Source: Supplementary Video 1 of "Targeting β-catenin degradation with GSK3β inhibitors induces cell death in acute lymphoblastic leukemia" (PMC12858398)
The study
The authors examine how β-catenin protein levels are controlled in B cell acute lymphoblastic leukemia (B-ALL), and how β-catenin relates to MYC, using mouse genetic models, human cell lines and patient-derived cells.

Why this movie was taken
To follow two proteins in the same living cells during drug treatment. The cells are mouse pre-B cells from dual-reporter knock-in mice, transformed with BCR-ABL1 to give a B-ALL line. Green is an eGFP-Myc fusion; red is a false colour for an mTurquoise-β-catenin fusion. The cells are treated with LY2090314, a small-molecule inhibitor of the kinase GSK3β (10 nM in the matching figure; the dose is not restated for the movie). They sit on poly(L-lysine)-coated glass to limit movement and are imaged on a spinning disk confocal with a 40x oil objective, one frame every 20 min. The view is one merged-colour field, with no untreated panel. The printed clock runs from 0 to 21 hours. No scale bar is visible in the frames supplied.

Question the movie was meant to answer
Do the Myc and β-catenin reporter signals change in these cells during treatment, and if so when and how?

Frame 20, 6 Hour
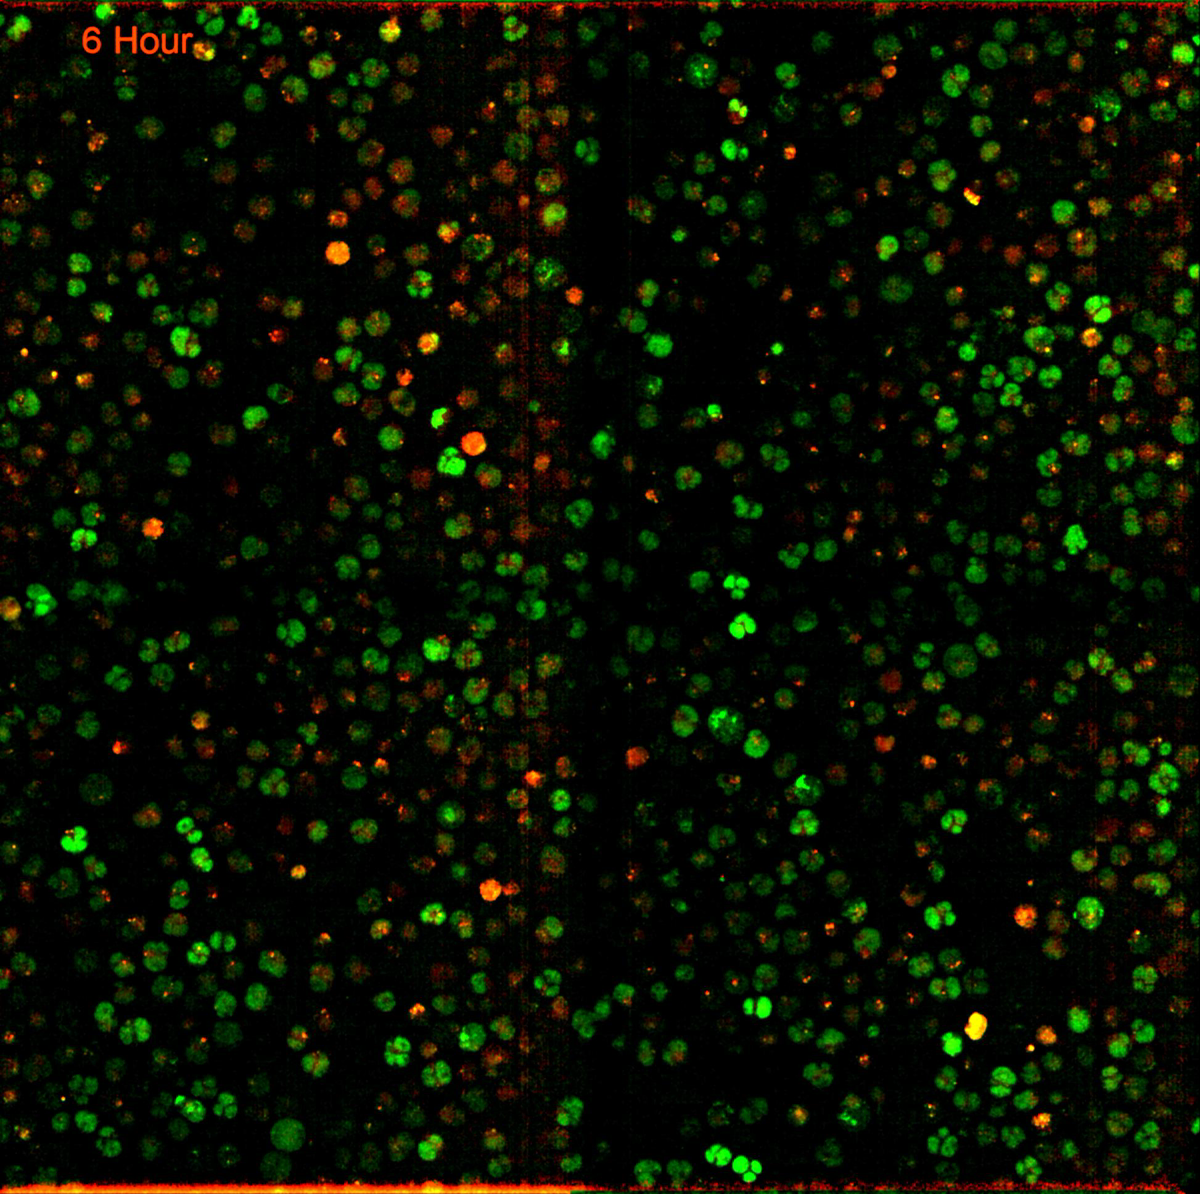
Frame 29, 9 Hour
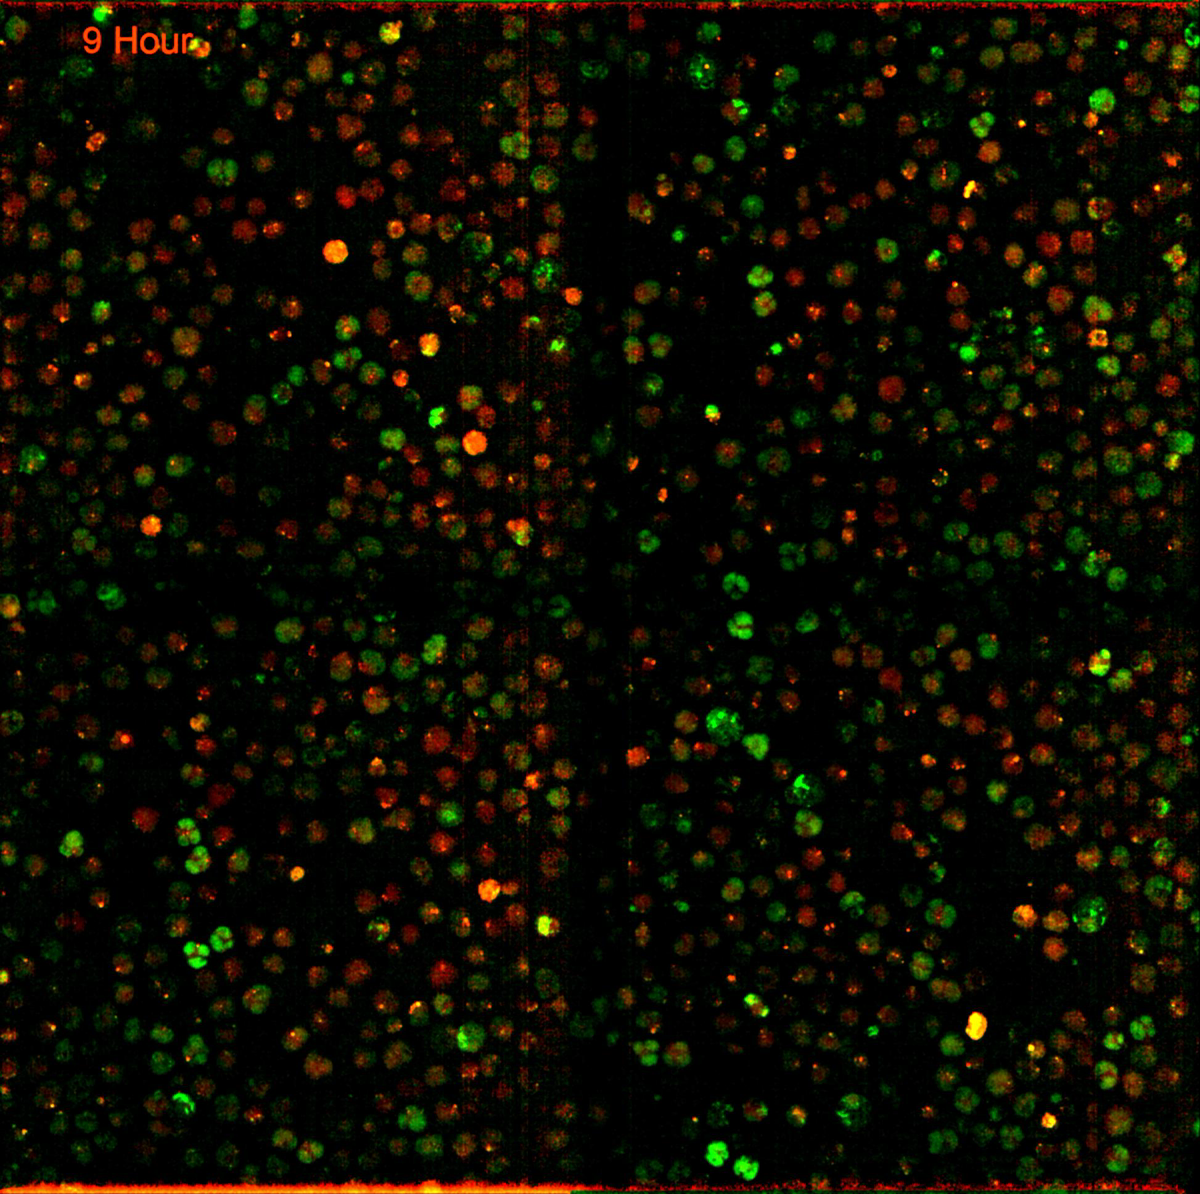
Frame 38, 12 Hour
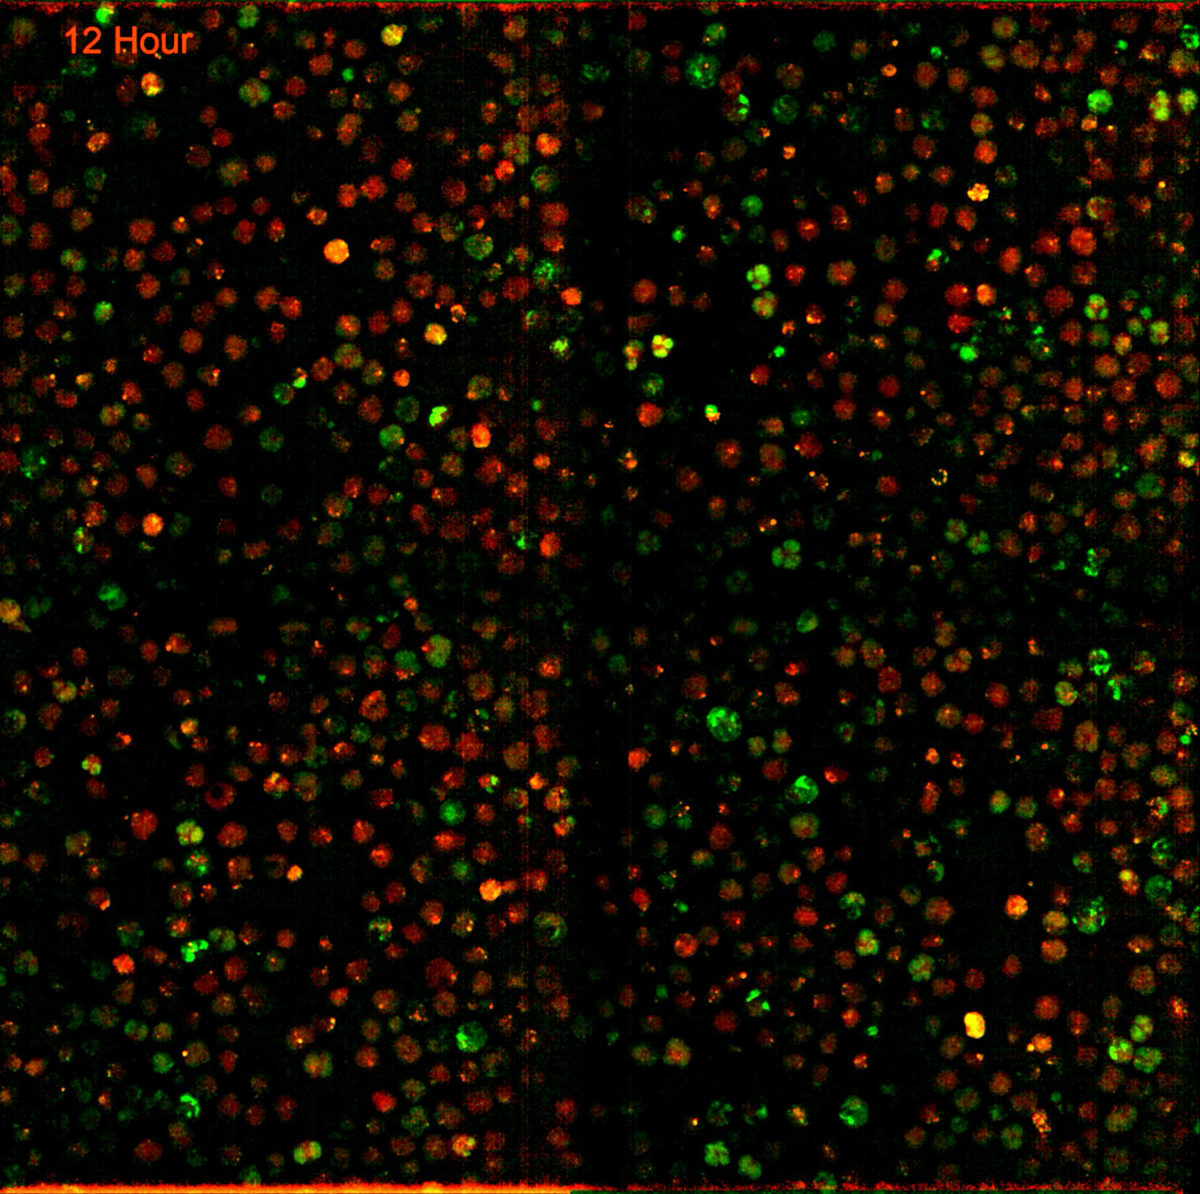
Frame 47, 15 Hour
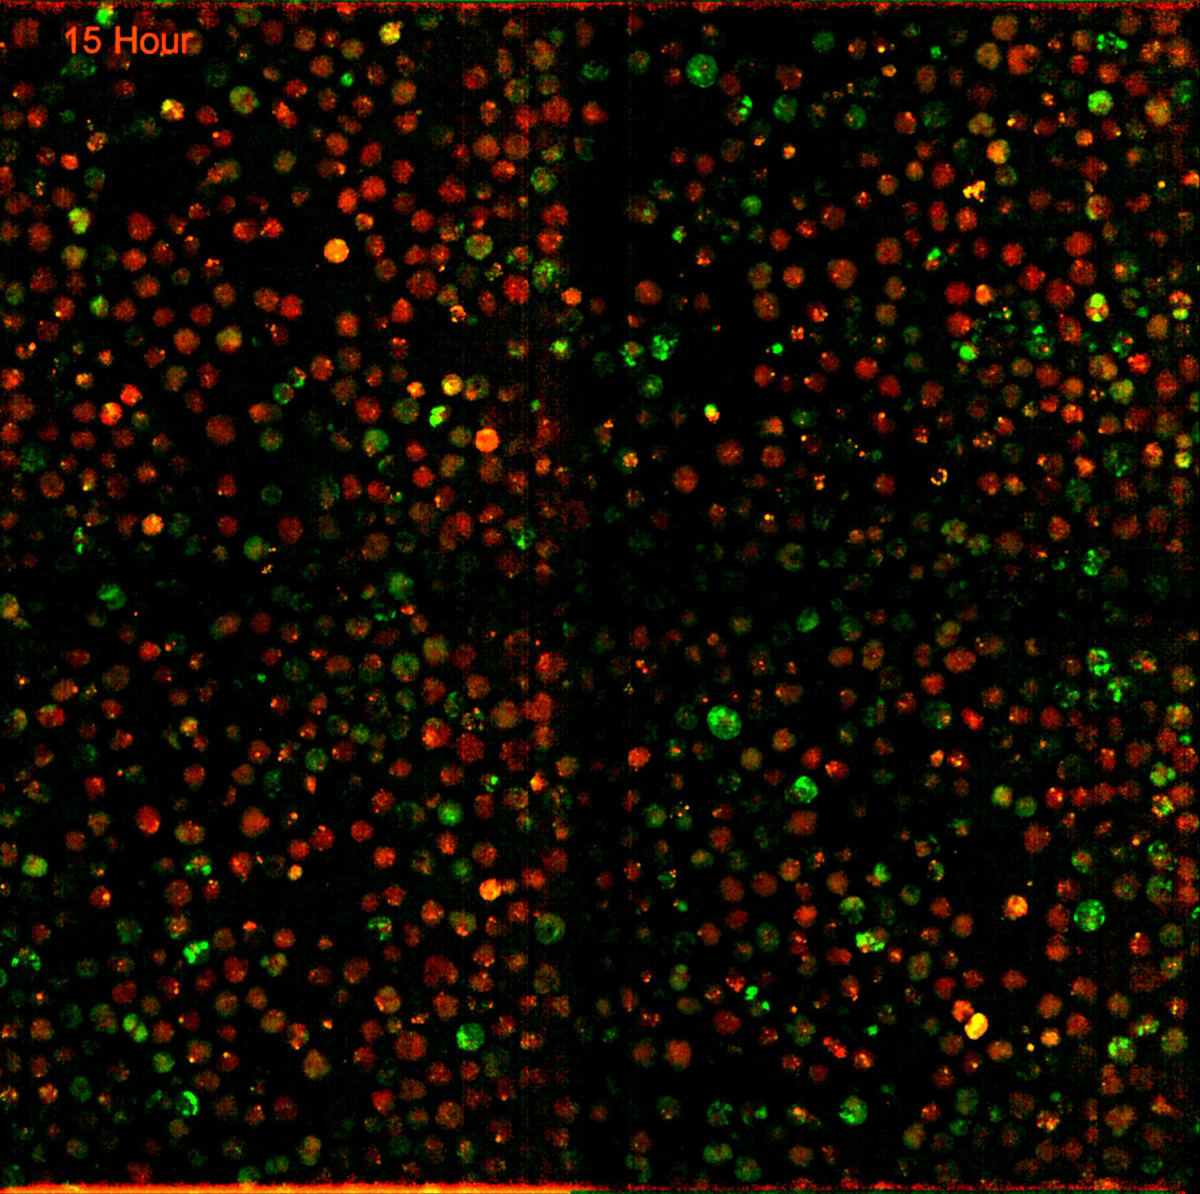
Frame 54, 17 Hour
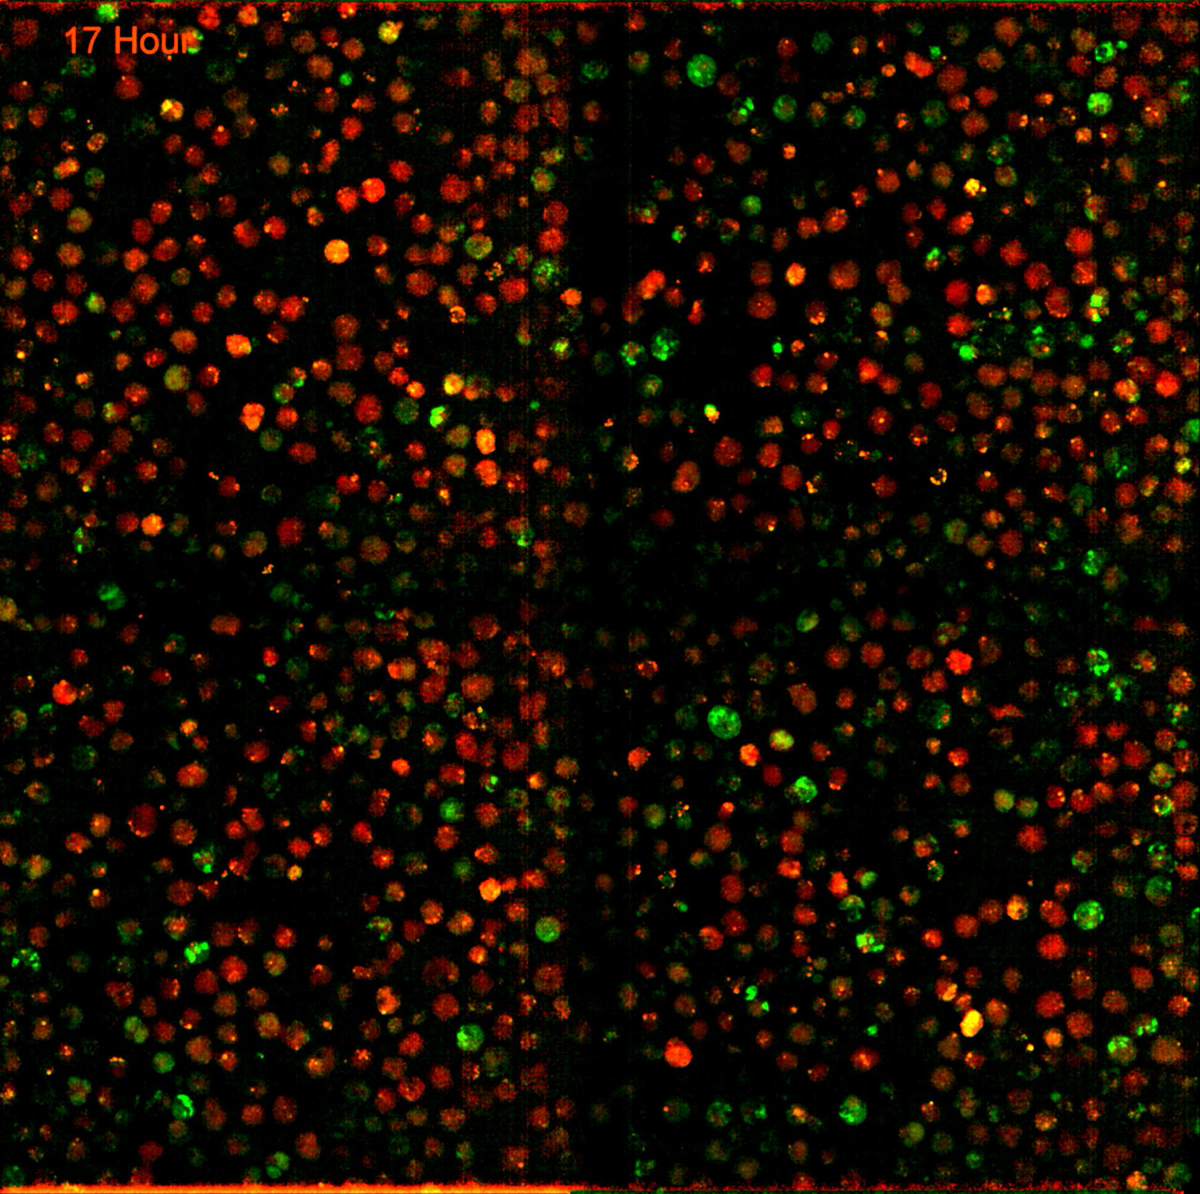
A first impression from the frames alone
Myc reaches its floor while β-catenin is still well below its final level. Seen: the typical cell's eGFP-Myc falls mainly between about 4 and 9 h and is nearly flat by 12 h. Diffuse mTurquoise-β-catenin keeps climbing to about 17 h. So the later β-catenin gain brings no visible further Myc loss in the typical cell. Inference: if β-catenin represses Myc, the effect saturates at an intermediate β-catenin level, as a threshold would. Alternatively, an independent GSK3β-dependent event sets Myc and β-catenin is a slower parallel readout. The background gives no dose or threshold relation. Display clipping at the low end of the Myc channel could fake the floor.

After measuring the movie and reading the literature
Myc bottoms out before β-catenin stops rising
In leukaemia cells given a GSK3β inhibitor, the typical cell's Myc reporter falls to a low, flat level by about 12 hours while its β-catenin reporter keeps rising by about a third, so extra β-catenin brings little visible further Myc loss, although that low level may simply be the reporter's background.

No untreated, β-catenin-null, graded-dose or non-reporter cells were filmed, so the cause of the Myc plateau is inferred.

B-ALL cells normally destroy β-catenin almost as fast as they make it and keep Myc high. The source paper shows that blocking GSK3β lets β-catenin accumulate and that Myc is then lost. The first reader noticed that the two changes do not end together. For the typical cell, that is right.

In the population, Myc falls steeply from 4 to 9 h, more slowly to 12 h, then not at all to 17 h (-0.06±0.08 per h), while β-catenin still rises at 1.19±0.20 per h. All four tiles agree on the order. In 69 of 85 tracked cells Myc is further through its change than β-catenin at 9 h. After 12 h, β-catenin rose by more than 20% in 189 of 266 already positive cells; Myc stayed within 20% in 106, fell further in 51 and rose in 32. Late responders still falling contribute: of 29 cells with high Myc at 12 h, 18 dropped. So the floor belongs to cells already low, not to a clock time.

The obvious artefacts fail. Static orange objects stay mostly steady and floor cells sit well above black. Bleed-through looks small.

Is β-catenin responsible? Within the movie, Myc loss tracks β-catenin: 25 of 27 cells that never gained it, outside dim seams, kept most of their Myc, against 15 of 82 that gained it. This is correlation; a cell that responds poorly to drug would show both. The paper's knockout supplies the causal evidence: without β-catenin, Myc loss at 16 h is relieved. Against tight coupling, per-cell half-times are uncorrelated (rho 0.06).

A saturating curve describes Myc against β-catenin far better than a line, with half-effect near one sixth of the final signal. It gives no support for a sharp threshold (exponent 0.7-3.0). In the paper's flow plots at 11-12 h, modal Myc sits by eye where non-reporter cells sit, so later Myc loss could be invisible. Early β-catenin is hidden by red clipping.

The nearest paper is the source itself. Its figure for this experiment stops at 12 h and does not plot the plateau. Its panels also do not match the movie clock ("0 h" resembles about 4 h), so absolute times are insecure.

Verdict: a real difference in timing, best explained by ordinary saturation of a known repression near the reporter's floor. A threshold remains possible but untested.

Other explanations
1. True threshold in β-catenin dose, with real residual Myc (about 0.15).
For: early plateau; weak, transient Wnt3A-induced β-catenin leaves MYC largely unchanged in PDX2/MXP2 (ED Fig. 4d).
Against: exponent compatible with 1; low red range clipped; floor near flow background. Untested.

2. β-catenin-independent GSK3β event sets Myc; β-catenin is a slower parallel readout (about 0.05).
For: uncorrelated half-times.
Against: 25 of 27 β-catenin-low cells keep their Myc; β-catenin deletion rescues Myc (Fig. 3h,i); in MiaPaCa2 cells GSK3 inhibition first raises Myc. Left open: a cell that takes up or responds to drug poorly would be low for both; the rescue is a 16 h endpoint.

3. A small active (nuclear, chromatin-bound or non-phosphorylated) β-catenin pool saturates before total β-catenin (about 0.10). Not measured here. PDX2 blots show non-phospho and total β-catenin both still rising at 8 h (Fig. 6d), which gives no sign of early saturation of the non-phospho pool.

4. Optical or display artefact makes the plateau (about 0.05).
- Low-end green clipping, bleaching, rescaling: not supported.
- Bleed-through hiding a continued fall: green over red 25-100 is 16.4 to 16.3 (median), 9.6 to 10.3 (10th percentile), so small. But G-R pixel correlation rises to 0.65 in red cells, so cancellation is not wholly excluded.
- Autofluorescent floor: likely in part, and included in the best explanation.

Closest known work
NEAREST: PMC12858398 (source; opened). Same: LY2090314 raises β-catenin and lowers Myc in these very cells, β-catenin is required, and weak Wnt3A-induced β-catenin leaves MYC unchanged. LEFT AS NEW: the measured single-cell order (green ahead in 69 of 85 cells), the plateau while β-catenin rises (106 of 189), and the saturating relation in display units.

PMC5373822 (eLife 2017; opened). Ikaros/NuRD represses Myc in mouse pre-B cells within minutes of Ikaros entry (primary transcript from 5 min, promoter polymerase from 30 min). Differs: Ikaros induced, no β-catenin.

PMC6279809 (Nat Commun 2018; opened). GSK3 inhibition in KRas-mutant MiaPaCa2: Myc rises to 8 h then falls, β-catenin stays raised to 72 h. Same: time courses separate. Differs: epithelial, blots, Myc rises first.

PMC9454631 (search opening only): Wnt dosage in T-cell development.

The six searches and a seventh gave no paper measuring Myc against β-catenin in single B cells. This covers only titles and abstracts in PubMed Central.

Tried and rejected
- Green floor from black-level clipping: rejected.
- Plateau from rescaling or bleaching: rejected by static orange objects.
- Plateau from newly detected dim cells: rejected; tracked cells show it.
- Plateau produced by choosing cells on their final red: re-tested choosing on the 12 h value only; it holds in 106 of 189 cells, so I narrowed the claim.
- Low-red cells lie only in dim seams: rejected; 27 of 33 lie outside.
- One tile driving the result: rejected.
- Linear dependence: fits worse. Lagged lines on truncated series are only indicative (best MSE 2.6 with green lagging 3 h, 9.0 with green leading 4 h). ΔAIC about 130 is inflated by autocorrelation.
- Sharp threshold: not shown (exponent 0.7-3.0).
- Matching per-cell half-times: looked for, not found (rho 0.06, n=81).
- First segmentation was disturbed by the bright bottom strip and redone. A check printed nothing.

